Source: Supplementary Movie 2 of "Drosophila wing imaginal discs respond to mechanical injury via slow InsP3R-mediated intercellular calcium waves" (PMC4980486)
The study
The authors film calcium signalling in wing imaginal discs of Drosophila larvae, both in discs dissected and cultured and in discs inside living larvae, and test what mechanical stress and selected genes do to it.

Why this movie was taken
It is part of the in vivo description of mechanically stressed discs. A living larva is glued to a slide with double-sided tape, and a wing disc is punched through the cuticle with blunt forceps, without piercing the cuticle. The calcium sensor GCaMP6s is driven in the wing pouch by nubbin-Gal4 (grey, brighter when calcium rises); the genotype is probably the control nub>GCaMP6s x yw, but the movie caption does not say. One widefield view, single channel. 54 frames; the printed clock runs from 0 to 530 s, so about 10 s apart (the methods give 6 s for this setup). How long after the punch the clock starts is not stated. The larva is alive and can move, which may shift the disc. Scale bar 100 µm.

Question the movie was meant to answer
Does calcium change in a wing disc inside the larva after mechanical stress, and if so, where and over what time?

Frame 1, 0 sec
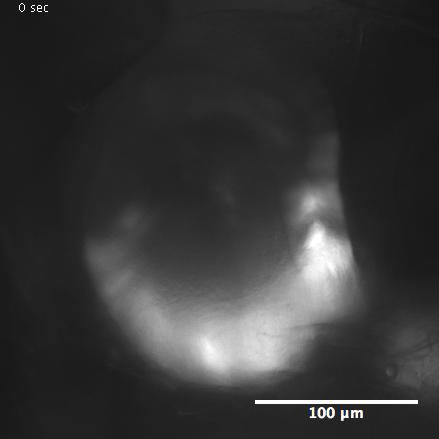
The wing disc is an epithelial sac inside the larva, bathed in hemolymph: a folded sheet of tall, tightly packed columnar cells under a thin squamous peripodial layer. Its pouch, which will become the wing blade, expresses GCaMP6s under nubbin-Gal4, so the signal reports cytosolic calcium in pouch cells only. At rest these cells should keep calcium low by pumping it into the ER and out of the cell. In epithelia generally, stress can release ER calcium through IP3 receptors or admit it through membrane channels, and gap junctions can pass the signal to neighbours. The punch deforms the disc without opening the cuticle, testing whether this happens in the animal.

The pouch is already uneven at clock zero: GCaMP6s is strong in a broad crescent along one margin, with two especially bright patches, while the centre and opposite margin are dim. Because the punch came before the clock started, the crescent is probably a calcium response already under way, either where the tissue was most deformed or where a signal has spread. One frame cannot prove this, since the curved pouch edge stacks more sensor-bearing cells in a widefield view. If calcium is responsible, the pattern should move or fade while the tissue stays put.

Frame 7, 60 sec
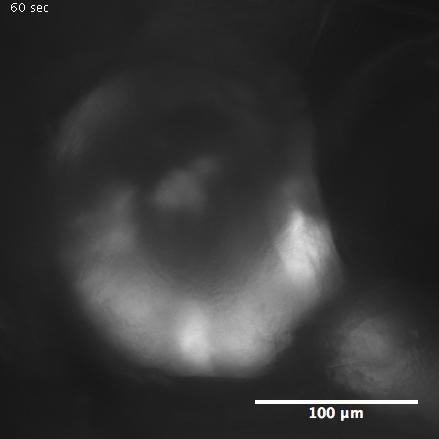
Calcium is now rising in some pouch cells while it falls in others, which supports reading the crescent as a response already under way. GCaMP6s dims along much of the crescent, and the small patch beyond its brighter end is almost gone by 60 s, so those cells are probably pumping calcium back into the ER and out of the cell. Meanwhile a barely visible spot in the pouch centre grows over the minute into a patch roughly 30 µm across, the crescent's dimmer arm broadens inward, and a faint streak appears on the opposite margin by 50 to 60 s.

The disc drifts by about 15 µm as a unit, which cannot explain opposite changes in different regions; nor can bleaching, though a focus shift may contribute. The central patch's gradual enlargement suggests slow cell-to-cell spread, perhaps through gap junctions carrying IP3 or calcium. The marginal streak is separated from the crescent by dim tissue, so it may have started independently. The two brightest patches persist, so calcium probably stays high there.

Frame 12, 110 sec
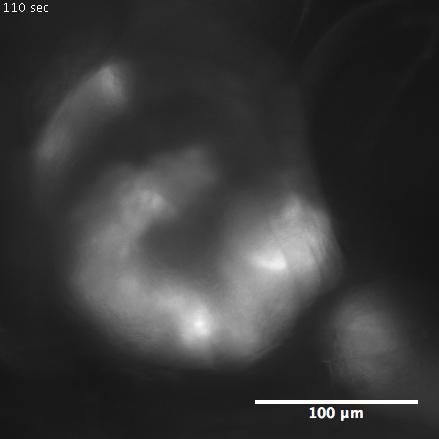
Calcium is now invading the pouch interior from two sides. The central patch extends toward the crescent's dimmer arm as that arm rises to meet it, and GCaMP6s bridges the two by about 90 s. From about 80 s, cells on the inner side of the opposite arm also switch on, their front advancing roughly 25 to 30 µm by 110 s. That is on the order of 1 µm/s, and it fits relay between cells, probably by IP3 or calcium through gap junctions with ER release renewing the signal. In cultured wing discs, calcium waves stop when gap junctions are blocked, or when IP3 receptors and store-operated entry are inhibited together [PMC5317010].

The two brightest patches of the crescent now hand activity inward. The one at the crescent's end dims while neighbouring inner cells brighten sharply. The core of the other dips only about 10% by 80 s and is back by 110 s, while its outer side fades and cells on its inner side brighten by about 40%. New neighbours joining is therefore the simplest reading, although a few core cells may have fired again. The marginal streak strengthens but remains separate. The disc shifts and focus softens slightly, so folding could sharpen the bright spots, but hardly explains these ordered advances.

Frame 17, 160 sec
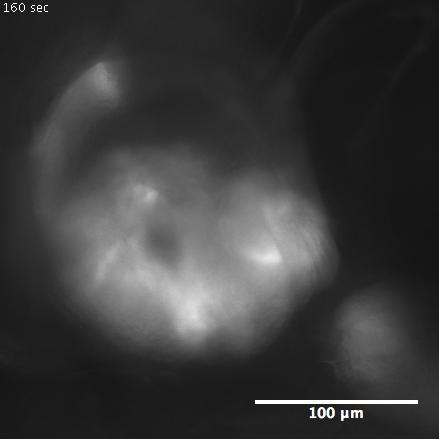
Calcium fronts are now converging on the pouch centre, recruiting most of the cells that were still quiet. GCaMP6s advances inward from the crescent's brighter arm by roughly 25 µm in 50 s, and the central patch grows to meet it. By about 150 s they join, enclosing a dim island that shrinks to about 20 by 35 µm at 160 s. This slow, steady closure again fits cell-to-cell relay, although out-of-focus light from active neighbours may make the island look smaller than it is.

Calcium also spreads outward from the crescent's other arm while the marginal streak lengthens toward it, so by 160 s the two nearly touch. The streak may have begun separately, but it is no longer clearly isolated. Meanwhile the crescent's outer rim and brighter tip dim, so earlier responders are probably clearing calcium as activity shifts inward. The tissue beyond the central patch stays dim, so not all of the disc has responded.

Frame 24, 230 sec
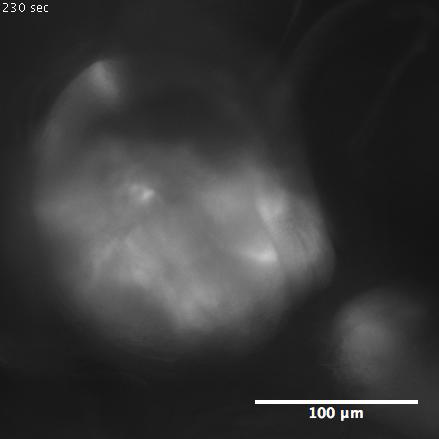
Calcium has now reached the last quiet cells in the pouch centre, and the response is shifting from recruitment to recovery. The enclosed dim island narrows to a faint slit by 180 s and is gone by 200 s. Its cells brighten while their neighbours fade, so the closure is not just lost contrast. The fronts cover roughly 10 µm from each side in 20 to 40 s, still slow enough for gap-junctional relay.

Recovery follows in order. Cells on the crescent's outer rim dim first, leaving a widening dark bay, then the intense inner patch fades, as if ER and plasma-membrane pumps were catching up. A separate body beside the disc, perhaps the haltere disc, holds steady, arguing against bleaching.

Calcium still rises elsewhere: in cells along the fold near the crescent's brighter arm, and at the margin where the other arm meets the streak. Two small bright spots barely change, so they may be folds or cells with sustained calcium. Tissue beyond the central patch remains dim.

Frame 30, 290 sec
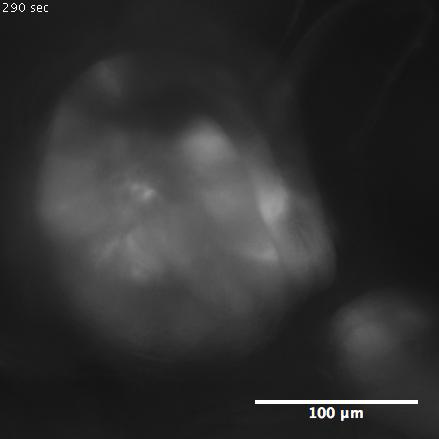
Recovery now dominates the pouch, while calcium rises in a few cells that had stayed quiet. GCaMP6s falls first along the crescent's inner band, which loses about half of its excess by 270 s, and more gradually through the centre, consistent with pumps returning calcium to the ER and out of the cell as release subsides. The separate body also dims, by roughly a sixth, so focus or bleaching may contribute a little, but neither explains cells brightening at the same time.

Beyond the central patch, tissue that had stayed dim has partly joined in: a faint zone appears by 240 s and becomes a patch about 30 µm across by 270 s, then barely expands. Its timing, as the central patch fades, suggests delayed relay, but a separate start is possible. Cells along the neighbouring fold stay bright, so they probably entered the response late or clear calcium slowly. The marginal streak fades at its far tip while signal broadens inward behind it. A dark band still separates it from the new patch.

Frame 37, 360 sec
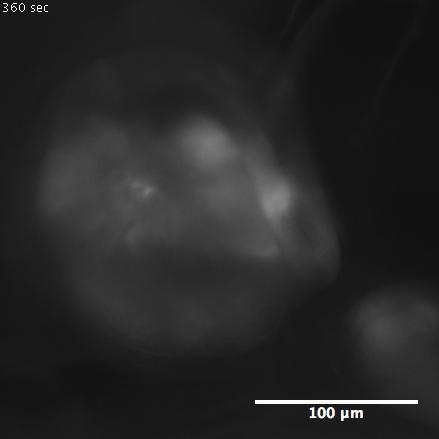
Recovery now sweeps across the pouch as an ordered edge, from the crescent side inward. The boundary of GCaMP6s loss advances roughly 35 to 40 µm through the centre in 70 s, about 0.5 µm/s, similar to the pace at which calcium spread in. No region brightens, so release has probably ended behind this edge while pumps refill the ER and export calcium. Position matters more than time of recruitment here: cells of the former dim island, among the last to respond, lose more than half of their excess signal, while the central patch just beyond, recruited about two minutes earlier, loses about a third. The marginal streak fades almost to background by 340 s, and the neighbouring arm weakens more slowly, leaving a diffuse zone on its inner side.

The late patch and the cells along the fold dim least, each by about a fifth, and now stand out as the main active areas. The late patch started late, and the fold cells lie on the side that recovery reaches last, although slow clearance or continued release is also possible and folding stacks signal. The separate body dims too as it shifts and loses detail, so focus probably contributes to the overall loss, but not to this regional order.

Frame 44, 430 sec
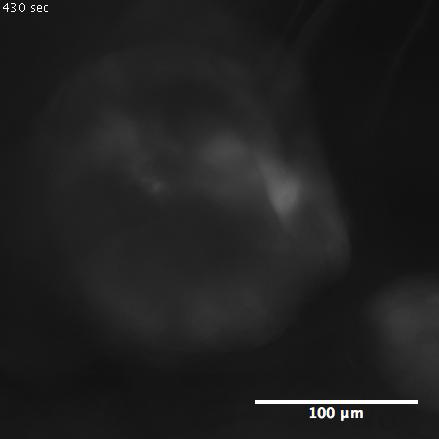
Calcium recovery now reaches most of the pouch, and no new front or repeat firing appears. The boundary of GCaMP6s loss keeps advancing from the crescent side across the centre, by roughly 30 to 50 µm in 70 s, close to its pace in the previous interval, and the loss is steady rather than sudden. This edge need not be a travelling signal: cells could simply shut off release at times graded across the pouch, perhaps because IP3 or strain decays first near the crescent, while pumps clear the calcium. The outer arm also fades, leaving a thin inner remnant.

The late patch now dims too, falling to half about two and a half minutes after it rose, so its late start explains its persistence. The fold cells stay brightest after about five minutes at raised calcium. The central patch stayed high for a similar time, so the fold is not clearly unusual; slow clearance or continued release remains possible there, with stacked tissue adding signal. The two small spots fade strongly, so they were mostly raised calcium rather than fixed fold brightness. The separate body loses about a quarter of its signal as it shifts and blurs, so focus may exaggerate the decline, but not its order.

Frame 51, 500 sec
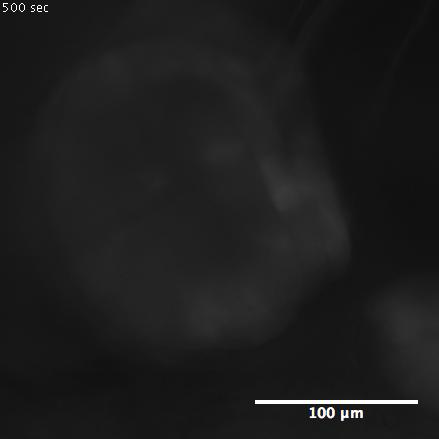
Calcium is now close to baseline across the pouch, as the last active cells recover. The thin remnant inside the outer arm fades first and is lost by 480 s, and the two small spots almost vanish. The late patch shrinks to a faint core about 20 to 25 µm across. The fold cells decline last, losing most of their excess signal by 500 s. Because they drop so far while the neighbouring disc edge barely changes, their brightness was mainly sustained calcium rather than stacked tissue. Release has probably ended there too, letting the pumps catch up.

GCaMP6s remains faint but nearly steady along the pouch margin, probably resting signal from more sensor-bearing cells in the curved edge. That steadiness argues against bleaching or focus as the main cause of the loss, although the separate body dims slightly. No new front appears, so this looks like one slow response lasting at least eight minutes, without a second wave so far.

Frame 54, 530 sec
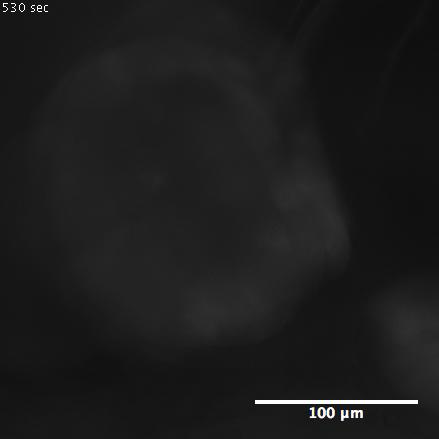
The last active cells return to baseline, ending the response. The late patch loses its faint core by about 510 to 520 s, and over the same 20 s the fold cells finish a decline that has run for about three minutes, until they barely differ from the neighbouring disc edge. This gradual loss fits release winding down while pumps keep refilling the ER and exporting calcium. GCaMP6s holds nearly steady along the margin and in the separate body, so focus or bleaching cannot explain these local losses. The dim ring and one faint central speck that remain are probably resting sensor signal or tissue thickness.

Over the whole movie, calcium rose region by region from the margins and centre through most of the pouch. Recovery then crossed from the crescent to the late patch and fold, following position more than order of recruitment, with no second wave by 530 s. This slow spread fits gap-junctional relay with ER release, but the movie does not test that route. Without a pre-punch or unpunched recording, it cannot prove on its own that the punch was the trigger.

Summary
The wing pouch is a sheet of tightly packed epithelial cells. They normally keep cytosolic calcium low by pumping it into the ER and out of the cell, and GCaMP6s reports when release or entry outpaces those pumps. At 0 s calcium is already high in a crescent along one margin, so the start was missed. By 60 to 110 s a central patch and a streak on the opposite margin have appeared, and fronts move inward at roughly 0.2 to 1 µm/s while early responders dim. The fronts close over the last dim island by about 200 s. A late patch joins at 240 to 270 s. Recovery then crosses from the crescent through the centre at about 0.5 µm/s, following position more than order of recruitment. Cells along one fold recover last, and by 530 s the pouch is near baseline. The spread fits IP3 or calcium passing through gap junctions, with ER release renewing the signal. Waves in cultured wing discs need gap junctions and filled ER stores, and stop under a drug that blocks IP3 receptors and store-operated entry [PMC5317010], and in the study's cultured Innexin2-knockdown disc cells flash singly without a shared front. This movie does not test that mechanism.

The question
The movie answers this partly. It clearly shows calcium changing in a disc inside the larva: activity lies in the marginal crescent at 0 s, invades the interior by 110 s, has moved to the centre, late patch and fold by 290 s, lingers mainly at the fold and late patch at 430 s, and is gone by 530 s. One slow response crosses most of the pouch in about nine minutes, without a second wave. That may only mean filming ended: in the study's other injured disc in a larva, new activity starts about 100 s after the first response has faded. Opposite changes in neighbouring regions rule out drift, focus or bleaching as the main cause, although focus softens during the film. The movie does not show that the punch triggered the response: there is no pre-punch or unpunched recording, the delay is unknown, and only one disc is seen.

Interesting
First, the central patch and marginal streak appear across dim tissue from the crescent. They could be separate stress-sensitive starting points, or one wave hidden by folding. I am moderately confident they are separate. Fast confocal volumes with a local, measured indentation would tell.

Second, cells stay high for very different times: about two and a half to three minutes in the late patch and the former dim island, but five or more in the central patch and probably the fold. Something other than recruitment time ends the response, perhaps graded IP3, strain or pump strength. The fold then declines gradually over about three minutes. It lies close to a small patch that was bright at 0 s and faded by 60 s, so some cells may have fired twice. The ordering is fairly certain, its cause is not. Imaging membrane tension alongside calcium, and partly lowering IP3 receptor, SERCA or stretch-activated channels such as Piezo, could separate these.

Third, the neighbouring body, perhaps the haltere disc, shows no travelling front, but loses more than half of its signal between about 200 and 480 s as it shifts and blurs. A focus change is likely, and a slow calcium fall is possible. If it carries the sensor, the lack of a front suggests that the signal travels within the wing epithelium rather than through hemolymph, or that this body was not deformed. I am unsure. Identify it by anatomy, keep it in focus, punch it directly, and test gap-junction (innexin) knockdown in the wing pouch.

